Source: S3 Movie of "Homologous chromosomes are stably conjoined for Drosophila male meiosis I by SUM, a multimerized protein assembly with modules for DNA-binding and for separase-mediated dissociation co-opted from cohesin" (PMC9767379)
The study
Drosophila melanogaster males do not use crossovers to keep homologous chromosomes paired for the first meiotic division (M I); they need special proteins, including UNO. UNO contains a site cut by the protease separase. The authors study how these proteins work, and what cutting UNO does.

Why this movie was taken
It films a live spermatocyte lacking normal UNO (uno null). It instead makes UNO-TEV-EGFP, in which the separase site is replaced by three TEV protease sites, and also expresses TEV protease in spermatocytes (betaTub85DP-TEV). A companion movie has no TEV. His2Av-mRFP (magenta) marks chromosomes; EGFP (green) reports UNO-TEV. Single panel, maximum projections of spinning disk confocal z-stacks, 45 s apart; printed clock from 0:00:00 to 1:21:46; scale bar 3 µm. The same sequence plays three times (probably about 110 frames each): normal display, enhanced green, then enhanced green channel alone in grey. Magenta display was adjusted over time, so its brightness is not quantitative.

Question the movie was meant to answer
How do the chromosomes behave during M I in this genotype, and is any UNO-TEV-EGFP signal visible, where and when?

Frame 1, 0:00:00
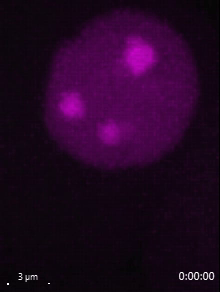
The cell is a primary spermatocyte approaching the first meiotic division. *Drosophila* males make no crossovers, so other work shows that homologs are held together by a protein complex containing UNO, MNM and SNM, most conspicuous on the X-Y pair. These links let the two homologs of each bivalent attach to opposite spindle poles and come under tension. At anaphase onset, separase activity should free them. Here the only functional UNO source is UNO-TEV-EGFP, which separase should not cut but TEV protease can. Because TEV is made in spermatocytes without waiting for anaphase, the experiment asks whether cutting UNO is enough to undo conjunction, perhaps before the spindle can use it.

The cell is now in late prophase I, before nuclear envelope breakdown: a diffuse His2Av-mRFP pool still fills a round nucleus roughly 11 µm wide with a sharp edge. Inside, chromatin occupies three well-separated masses, one larger than the others. Their number fits the usual territories of the two large autosome pairs and X-Y, but they are too blurred to show whether homologs are joined within each. No UNO-TEV-EGFP focus is visible on any of them; cleavage and dispersal could explain this, though a weak signal could be missed at this display setting.

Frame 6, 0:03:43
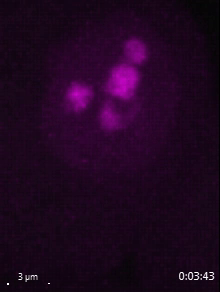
The spermatocyte is entering M I. Its nuclear barrier is failing: the diffuse His2Av-mRFP pool loses its contrast with the cytoplasm from about 0:01:29, and only about a quarter of that contrast remains at 0:03:43, while the cytoplasmic signal rises. Soluble histone is therefore probably leaking out as the envelope becomes permeable, which display changes alone would not mimic.

As the barrier fails, the chromosomes start to move. The largest mass shifts about 2 µm inward, and a smaller body emerges from it by 0:02:59 and is almost detached at 0:03:43, making four main masses. The lower mass then moves toward them, with a faint arc of chromatin beside it. Microtubules gaining access to kinetochores probably drive this. The split could be homologs coming apart without intact UNO; in uno null spermatocytes some bivalents survive until envelope breakdown and then come apart as soon as spindle forces act [PMC7529252]. Two territories overlapping in projection, or a non-homologous contact breaking, would look the same here. UNO-TEV-EGFP still shows no visible focus.

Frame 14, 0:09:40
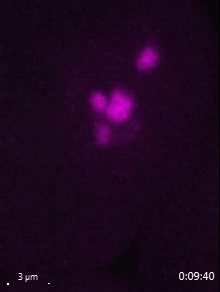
The spermatocyte is in early prometaphase I, with its chromosomes condensing and moving as separate units. The last nuclear haze of His2Av-mRFP fades by about 0:06:42, while the smaller masses become more compact.

The body that emerged from the largest mass is now clearly on its own: their centres move from about 2 to 4 µm apart with no visible chromatin link, mainly because the largest mass moves away. Meanwhile the lateral mass closes on the largest one, backing off near 0:08:56 before touching it. Such independent, uneven moves suggest kinetochores catching microtubules without yet reaching stable bipolar attachment.

Four sizeable masses, plus faint chromatin beside the lower one, exceed the three large bivalents expected and favour at least one pair having come apart. However, the masses cannot be identified, so two separating bivalents remain possible. UNO-TEV-EGFP still forms no visible focus, consistent with TEV cleavage but not proof of it.

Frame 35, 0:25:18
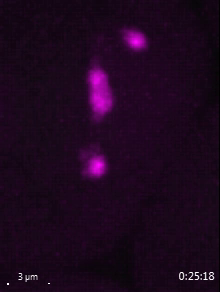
The spermatocyte is still in M I but builds no metaphase plate; its chromosomes scatter along the cell instead. The lower mass first joins the lateral and largest ones, giving a tight cluster by 0:14:53. The cluster then opens: the lateral and lower masses both draw back from the largest, standing side by side at 0:17:51, after which they go opposite ways. The lateral mass returns and merges, in projection, with the largest by 0:20:50, forming a body about 3.5 to 4 µm long at 0:25:18. The lower mass keeps leaving, at roughly 0.2 µm/min until about 0:21 and 0.6 µm/min afterwards, ending about 5 µm from the central chromatin. The body that separated early dips toward the cluster and backs away without rejoining it; it and the lower mass end about 9 µm apart.

Conjoined homologs pulled toward opposite poles would normally settle near the equator under balanced tension. These one-at-a-time departures and returns look like univalents with unstable attachments; in mnm mutants, univalents likewise keep jumping long after bivalents would have settled [PMC5957430]. The outlying masses could be former partners, but nothing identifies them. The long central body could be a stretched bivalent or separate chromosomes overlapping, so conjunction may not be lost everywhere. UNO-TEV-EGFP still shows no focus.

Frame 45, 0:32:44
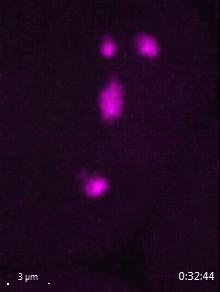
The spermatocyte is still in M I, and its chromosomes continue to disperse individually. A small body slides out of the upper end of the central mass, joined only by a narrow neck at 0:26:47 and separated by a gap from about 0:29:01. It travels about 2 µm poleward and ends about 3.5 µm from the remainder, beside the mass that separated early. This shows that the long central body contained separable units. The split is gradual, without an obvious snap, and could be homologs parting or non-homologous chromosomes that merely overlapped.

The lower mass moves about 1.5 µm farther outward, while the upper mass that left first makes little sustained poleward progress. This uneven timing still argues against synchronous anaphase and fits univalents pulled by unopposed kinetochore fibres. The remaining central mass, about 3 µm long, probably holds more than one chromosome, perhaps with balanced attachments, but a surviving bivalent cannot be excluded. No UNO-TEV-EGFP focus appears, even where chromatin separates.

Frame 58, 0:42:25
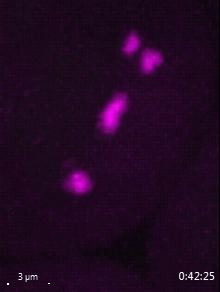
The spermatocyte seems to pause in M I with its chromosomes already divided between two spindle ends. The upper pair and the lower mass stay about 10 µm apart, so no anaphase-like advance occurs. The two upper bodies draw together, from about 3 to 2 µm, mostly by 0:37:12, without fusing, as expected if fibres converge on a shared pole. The lower mass then shifts about 1.4 µm sideways, and the line between the outer groups tilts by roughly 10°. The central mass tilts with it, suggesting that the unseen spindle turns as a unit.

That central mass narrows but stays near mid-spindle, lengthwise along the inferred axis. Opposing pulls on a surviving bivalent could do this, as could bipolar or merotelic attachment of univalents; nothing here shows which. Faint chromatin still flanks the lower mass and might be a small fourth chromosome. UNO-TEV-EGFP shows no focus, even on the central mass, where lasting conjunction would be most plausible.

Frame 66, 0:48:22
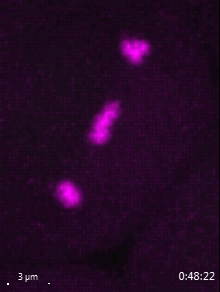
The spermatocyte is gathering its outlying chromosomes into two polar groups while one body stays between them. The two upper masses make contact at about 0:45:23 and become one compact, lobed group by 0:48:22. Because they arrived separately, this is probably clustering at a shared pole, not renewed homolog pairing. The outer groups also drift apart gradually, from about 10 to 11 µm. This could reflect slow spindle lengthening or further poleward pulling, but it is not a clear anaphase onset.

The central body, still roughly 3 to 3.5 µm long, bends and shows a shallow waist around 0:46:08, but does not divide. It now sits almost exactly midway between the groups, suggesting pulls toward both poles. A residual bivalent or bipolarly attached univalents would still fit. The faint chromatin beside the lower mass is no longer distinct, perhaps absorbed or out of focus. UNO-TEV-EGFP shows no focus at the waist or elsewhere.

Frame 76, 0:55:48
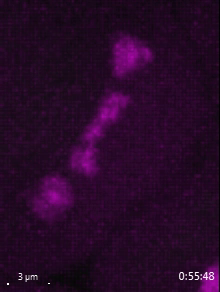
The spermatocyte now appears to leave M I, passing through an abnormal anaphase into telophase-like decondensation. The central chromatin stretches first: its waist deepens by 0:50:36, and at 0:52:05 two unequal parts are barely joined. By 0:55:48 it spans about 6.5 µm, twice its earlier length, with a thin strand still apparently linking the parts. The polar groups stay about 11 µm apart, because they were already near the poles.

From about 0:52:05 the polar masses swell from roughly 2 to 3 µm and lose their sharp edges, with the central chromatin loosening too. Spreading chromatin, not just the dimmer display, explains this; falling Cdk1 activity is the likely cause. Decondensation comes about 51 minutes after the nuclear barrier began to fail, close to the 53 minutes reported for uno mutants and well beyond the 35 of controls [PMC7529252].

The cell thus exits with lagging chromatin. In mnm mutants, univalents attached to both poles wait near the equator, and the bi-oriented ones lag severely as their sister kinetochores are pulled apart [PMC5957430], which this stretching resembles. A bivalent held by uncut UNO-TEV could also form a bridge, but no UNO-TEV-EGFP focus marks the strand, which gives that alternative no support.

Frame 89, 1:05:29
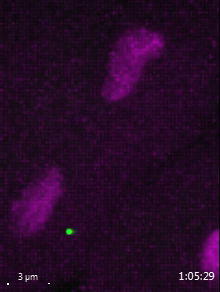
The spermatocyte resolves its lagging chromatin and forms two telophase nuclei. The strand thins by 0:57:18 and parts by 0:58:47, leaving a tapered tail on the upper half. The lower half reaches its polar group first, and the upper half joins the opposite one at about 0:59:31. The polar groups stay about 11 µm apart until then, so chromosome-to-pole movement probably does most of this late work. Each combined mass then smooths into an elongated nucleus about 5 to 6 µm long, probably as the envelope reforms around decondensing chromatin. No separate chromatin remains between them, but the upper nucleus carries about 1.3 to 1.4 times the projected His2Av-mRFP signal of the lower. That hints at unequal segregation, although the lower nucleus is blurred at its outer end.

The strand's parting argues against a lasting bridge held by separase-resistant UNO and favours stretched arms or opposing attachments that gave way. In the companion cell without TEV, by contrast, a chromatin bridge with a bright UNO-TEV-EGFP focus lasts more than 30 minutes. A bright point appears only at 1:05:29, about 2 µm from the lower nucleus and off the chromatin; its position and lateness do not support a conjunction focus.

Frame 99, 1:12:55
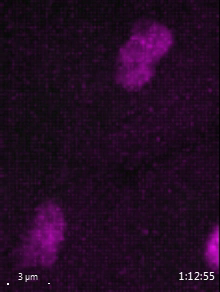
The two daughter nuclei move apart and remodel as the cell passes through late telophase and, probably, cytokinesis. Their centres separate steadily from about 12 to 14 µm, with the lower nucleus travelling roughly two and a half times as far as the upper. Whole-field drift cannot explain this, because the neighbouring nucleus does not follow the lower one.

Residual cytoplasmic His2Av-mRFP faintly outlines the cell, and one flank, nearly straight at first, becomes indented between the daughters from about 1:07 to 1:10; a dark gap sits at the tip of the indentation by 1:12:55. This is probably a cleavage furrow, although the opposite flank is not clear and a neighbouring cell pressing in could contribute. Late spindle elongation together with furrowing could therefore drive the nuclei apart, but microtubules are unlabelled.

The upper nucleus shortens from about 6 to 5 µm without clearly widening, with mottled His2Av-mRFP inside, which fits decondensed chromatin relaxing within a reforming envelope. The lower nucleus stays elongated and its outer end is too faint to measure well. No bridge or stray chromatin reappears between them, so the earlier strand was fully resolved.

The bright point of 1:05:29 is gone in the next time point and does not return, making a detection artefact more likely than a stable UNO aggregate. No UNO-TEV-EGFP signal appears on either nucleus.

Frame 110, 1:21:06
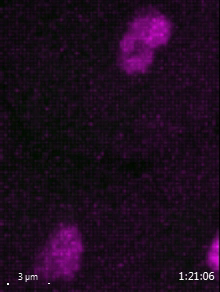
The two daughter nuclei keep moving apart and remodelling, with no sign yet of entry into M II. Their centres go from about 14.5 to 16 µm apart. The lower nucleus drifts outward and, mainly from 1:14:24 to 1:18:08, sideways, while the upper moves outward mostly after 1:17:23. The line between them turns by roughly 7°, suggesting that the daughters are being repositioned as they round up rather than simply pushed apart by a spindle.

The dark gap at the indented flank persists between the daughters, and a dark line extends from it toward the opposite side by 1:20. This fits cytokinesis having partitioned much of the cell, although the far side is too dim to show how complete it is. Other work shows that these divisions end with a ring canal rather than full abscission [PMC8870657].

Inside the upper nucleus, a His2Av-poor region becomes clear by 1:18:08 and persists. Decondensed chromatin is probably spreading around the reforming nuclear interior, though uneven packing of chromosome groups would look similar. The lower nucleus stays diffuse and blurred at its outer end. Neither nucleus recondenses, and no chromatin bridges them.

UNO-TEV-EGFP has formed no convincing focus through M I at this display setting, so premature loss by TEV remains plausible; the enhanced display is the stronger test for weak signal.

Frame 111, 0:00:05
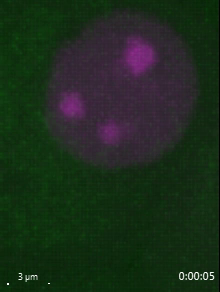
This is not a new division. The replay returns to the same late prophase I spermatocyte, with its intact nucleus and three separate chromatin territories, now with enhanced UNO-TEV-EGFP display.

Even so, no compact UNO-TEV-EGFP focus stands out on any of the chromatin masses. Intact conjunction complexes should be most concentrated on the X-Y pair, and the companion cell without TEV does show an intense UNO-TEV-EGFP focus on one chromatin mass at this stage. UNO-TEV is therefore already missing from that site here, or very scarce, before nuclear envelope breakdown. Conjunction is then probably weakened in prophase, before the spindle pulls. TEV cleavage is the likely cause, because the same construct is clearly made and recruited without TEV, although a single companion cell does not exclude variation in expression.

What appears instead is a weak, diffuse haze in the cytoplasm, stronger on one side of the nucleus, with no clear enrichment inside it. It could be autofluorescence or freed EGFP-bearing fragments; amplified background prevents a choice.

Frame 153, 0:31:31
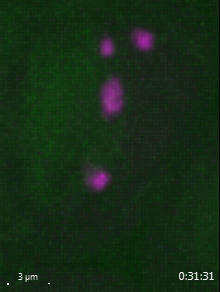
The chromosomes scatter in M I without any visible UNO-TEV-EGFP concentrated on them, even with the signal amplified. This replay covers the same passage from prophase through prometaphase. No compact focus exceeds background on the body that separates early, on the opening cluster near 0:15:48, or at the narrow neck of the central mass at 0:26:17, before its upper body is free at 0:31:31. The central mass looks slightly mottled, but no more than the surrounding noise. Retained conjunction there is therefore less likely, though UNO below detection could persist. Together with the empty prophase territories, this favours univalents moving independently over homologs being torn apart, with TEV cleavage the probable cause.

The weak haze, at first bounded by the nucleus, moves inward over one side of the former nuclear area after envelope breakdown, while the far side stays dark. By 0:31:31 it lies along one flank of the chromosomes and reaches them. Organelles gathering against the spindle would do this; in other work, mitochondria line up along the spindle outside the membranes that ensheathe it [PMC8870657]. Freely diffusing EGFP fragments would be expected to spread more evenly, but uneven background limits that inference.

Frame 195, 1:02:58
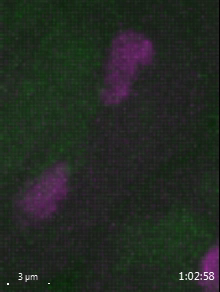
The spermatocyte completes M I without visible UNO-TEV-EGFP on the chromatin most likely to have kept conjunction. In this amplified replay, the central body that stays between the poles carries no compact focus as it narrows, bends and constricts off-centre from about 0:47:15 to 0:52:29. Nor does the strand, which still joins its halves at 0:57:43, when the lower half already abuts its polar group. In the companion cell without TEV, the late bridge does carry a bright UNO-TEV-EGFP focus. A bridge held by many uncut UNO-TEV links therefore becomes unlikely here; opposing or merotelic attachments of univalents, with stretched chromatid arms, fit better. UNO below detection cannot be excluded.

The two telophase nuclei at 1:02:58 show no EGFP enrichment, so reforming envelopes do not visibly collect freed fragments or recruit new UNO-TEV. Weak haze persists beside the dividing chromosomes, and similar haze lies next to the neighbouring cell's nucleus. That makes it a general cytoplasmic signal, but the neighbour presumably shares the genotype, so autofluorescence and soluble EGFP fragments remain equally possible.

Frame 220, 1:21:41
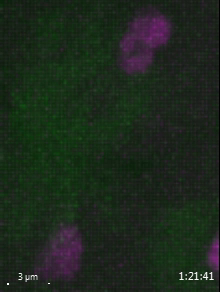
The two daughter nuclei finish M I and remodel without recruiting visible UNO-TEV-EGFP, even with the signal amplified. They move from about 10.5 to 16 µm apart, mostly through the lower nucleus's outward travel. In the upper one a His2Av-poor pocket is faintly hinted at by 1:11:57 and is clear from 1:18:41, with chromatin around it. EGFP in this pocket matches the rest of the nucleus, so freed fragments do not visibly accumulate in the reforming nucleoplasm, though import might be slow or the fragments too dilute.

The hard-edged bright point off the chromatin at 1:05:57 is the same single time point shown again, absent before and after. It is probably a detection artefact, not UNO.

Weak haze extends between the daughters and along one flank, with a faint streak aligned with their axis near 1:08:57. In other *Drosophila* spermatocytes, mitochondria line up along the spindle and are partitioned between the daughters [PMC8870657], so organelles are my guess for the source. Soluble EGFP fragments remain possible. Absent foci from prophase to telophase fit early TEV cleavage, particularly as the companion cell without TEV keeps a bright focus even in telophase.

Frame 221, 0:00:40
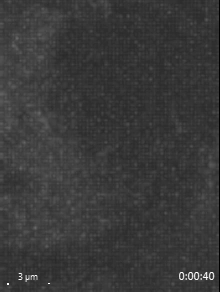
This is the same late prophase I spermatocyte again, now with UNO-TEV-EGFP shown alone, so His2Av-mRFP can no longer mask a weak signal on chromatin. The nucleus still holds no compact UNO-TEV-EGFP focus: its interior looks darker than the cytoplasm on one flank, and its speckles resemble those elsewhere in the field. In companion cells shown the same way, a conjunction complex is a distinct, lasting spot: intense without TEV, and weak but obvious in a TEV-expressing sibling that keeps one normal uno copy. UNO-TEV is therefore already absent or very scarce here before the spindle can pull.

The lack of nuclear enrichment also argues against a large pool of freed EGFP fragments inside the nucleus. They could be degraded, dilute or exported. Faint streaks in the haze, including one near the expected nuclear margin, are probably membranes or autofluorescent organelles. TEV cleavage is the likely explanation. The weak spot in the sibling suggests that TEV need not remove every UNO-TEV molecule where normal UNO maintains the complex, so traces below detection remain possible here.

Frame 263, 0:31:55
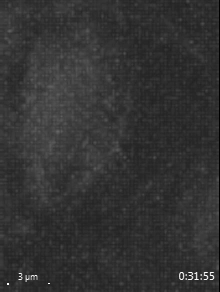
The spermatocyte goes from prophase through its chromosome scattering without assembling a visible UNO-TEV-EGFP focus, and with His2Av-mRFP absent nothing can mask one. No spot persists between time points, so retained conjunction would need UNO below detection; the TEV-expressing sibling with a normal uno copy keeps a weak but steady dot through this whole phase. This supports conjunction being lost before the spindle pulls, with TEV cleavage the probable cause.

What does reorganise is the weak cytoplasmic haze. It first borders a darker nucleus, then moves 2-4 µm inward after envelope breakdown, mostly between 0:05:52 and 0:16:17. From about 0:21:30 it also gains an outer margin, becoming a tapered domain with faint curved streaks along its inner edge by 0:31:55. The central and lower chromosomes lie on that inner edge, while the far side stays dark.

This uneven, streaked pattern suggests membranes or mitochondria gathering along the spindle more than freely spreading EGFP fragments. A similar haze gathers beside the chromosomes in the sibling, so it is not peculiar to cells that lose conjunction. Cell rounding or drift could also contribute, as the spindle is unlabelled.

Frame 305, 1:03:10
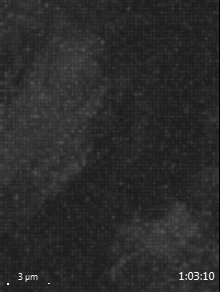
The spermatocyte goes through its prolonged M I, late chromatin stretching and early telophase without visible UNO-TEV-EGFP foci. With His2Av-mRFP absent, no lasting spot or line marks the interval around 0:52:45 to 0:57:57, when the chromatin strand was stretched and parted. This again favours stretched or opposingly attached univalents over a bridge of many uncut UNO links.

The cytoplasmic haze follows the division. It becomes a compact, tilted oval about 10 to 11 µm long by 0:47:32, then elongates diagonally to at least 13 µm by 1:03:10, partly leaving the field. The chromosomes lie along its inner flank, and a fainter streak runs along their other side by 1:03:10. This broadly accompanies anaphase, so mitochondria or membranes stretching along both sides of the spindle are a plausible source, though no organelle is labelled and no cleavage furrow is clear yet.

A second haze advances from the field edge after 0:42:20 and forms an irregular patch by 1:03:10, probably neighbouring-cell cytoplasm. It resembles the haze of the dividing cell, but the neighbour presumably shares the genotype, so this does not separate autofluorescence from soluble EGFP fragments.

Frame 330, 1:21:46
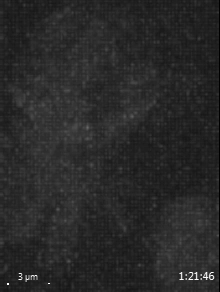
The dividing spermatocyte redistributes its cytoplasm as the daughters remodel, still without a lasting UNO-TEV-EGFP focus. The elongated haze keeps a fairly sharp flank until about 1:12:05, then broadens and loses that edge. Toward the upper daughter, a streak separates from the main haze by 1:09:07, and the dark gap between them widens by 1:18:47. By 1:21:46 haze cups this darker pocket from below, with fainter arms reaching toward the lower daughter.

The pocket is not the upper nucleus, which at this time lies mostly beyond it, with its centre about 5 µm farther toward the cell's outer end. It is more likely organelle-poor cytoplasm, perhaps where the half-spindle lay, bounded by mitochondria or membranes as these rearrange after division. The arms diverge near the level where an indentation separates the daughters in the His2Av-mRFP replays, as expected if organelles are shared out across a narrowing waist, but this view shows no furrow directly. The neighbouring haze becomes a smoother, rounded domain, probably that cell's cytoplasm reorganising.

The few bright specks at 1:21:46 do not persist from earlier time points. Across M I, absent foci and early chromosome dispersal fit conjunction lost before anaphase through TEV cleavage; in the companion cell without TEV, both a bright focus and a lasting bridge remain.

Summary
In *Drosophila* spermatocytes, UNO-containing complexes hold homologs together so that opposing spindle pulls can balance each bivalent. Separase normally ends this at anaphase; here TEV can cut UNO earlier.

The cell starts in late prophase I with three chromatin territories (0:00:00). Nuclear His2Av-mRFP disperses from about 0:01:29 to 0:06:42, as the envelope becomes permeable. A smaller body leaves the largest mass by 0:03:43. The chromosomes cluster near 0:15, then disperse one at a time, without a stable metaphase plate. By 0:42:25 two bodies lie toward one pole, one toward the other and an elongated body between them. This suggests univalents drawn poleward independently.

Around 0:50:36 to 0:58:47 the central body stretches and parts, while the polar masses decondense. Its halves join the polar groups by about 0:59:31. Two telophase nuclei then remodel and move apart, to about 16 µm, as one flank of the cell becomes indented between them from about 1:07, probably by a cleavage furrow. Equal chromosome content was not shown; the upper nucleus carries more projected His2Av-mRFP signal.

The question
Chromosome behaviour is fairly clear: instead of aligning and separating together, chromosomes disperse long before anaphase (0:03:43, 0:25:18, 0:31:31, 0:42:25), and one body lags until about 0:58:47. This fits premature loss of conjunction, as in uno null mutants [PMC7529252], although unidentified masses leave the number of separated homolog pairs unknown.

No convincing UNO-TEV-EGFP focus appears on chromosomes at any stage, including prophase in the enhanced and EGFP-only replays (0:00:05, 0:00:40). Only weak, unassigned cytoplasmic haze is visible. In the companion without TEV, a bright focus marks one chromatin mass from prophase to telophase, the chromosomes gather together, and a bridge then persists. A TEV-expressing sibling with one normal uno copy keeps a weak dot until about anaphase and forms two compact nuclei without scattering. Early TEV cleavage is therefore the likely cause of both the missing signal and the scattering. One cell per genotype was compared, and signal below detection remains possible.

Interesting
1. The central chromatin stays between the poles, then stretches and splits (0:42:25 to 0:58:47). In mnm mutants, about 30% of univalents bi-orient and lag as sister kinetochores pull apart, and about 38% stay equatorial, probably merotelic [PMC5957430]. Either could explain this; a residual bivalent is less likely without a focus. Confidence is moderate. Labelled kinetochores, microtubules and chromosome-specific loci would distinguish them.

2. Decondensation begins about 51 minutes after nuclear breakdown starts, against about 30 in the TEV-free companion and 38 in the sibling. Published values are 53 for uno mutants and 35 for controls [PMC7529252]. M I is thus prolonged but not blocked, perhaps because the spindle checkpoint responds to univalents only for a limited time. Confidence is moderate for the delay and low for its cause. Image Mad2 or Cyclin B, and repeat without Mad2.

3. Cytoplasmic haze gathers near the chromosomes, elongates during division and later surrounds a dark pocket that lies outside the upper nucleus. Mitochondria lining the spindle [PMC8870657] or membranes are plausible, and the sibling shows similar haze. Redistribution is moderately certain, its source uncertain. Organelle markers, an EGFP-free control and EGFP immunoblots would test autofluorescence against cleavage fragments.

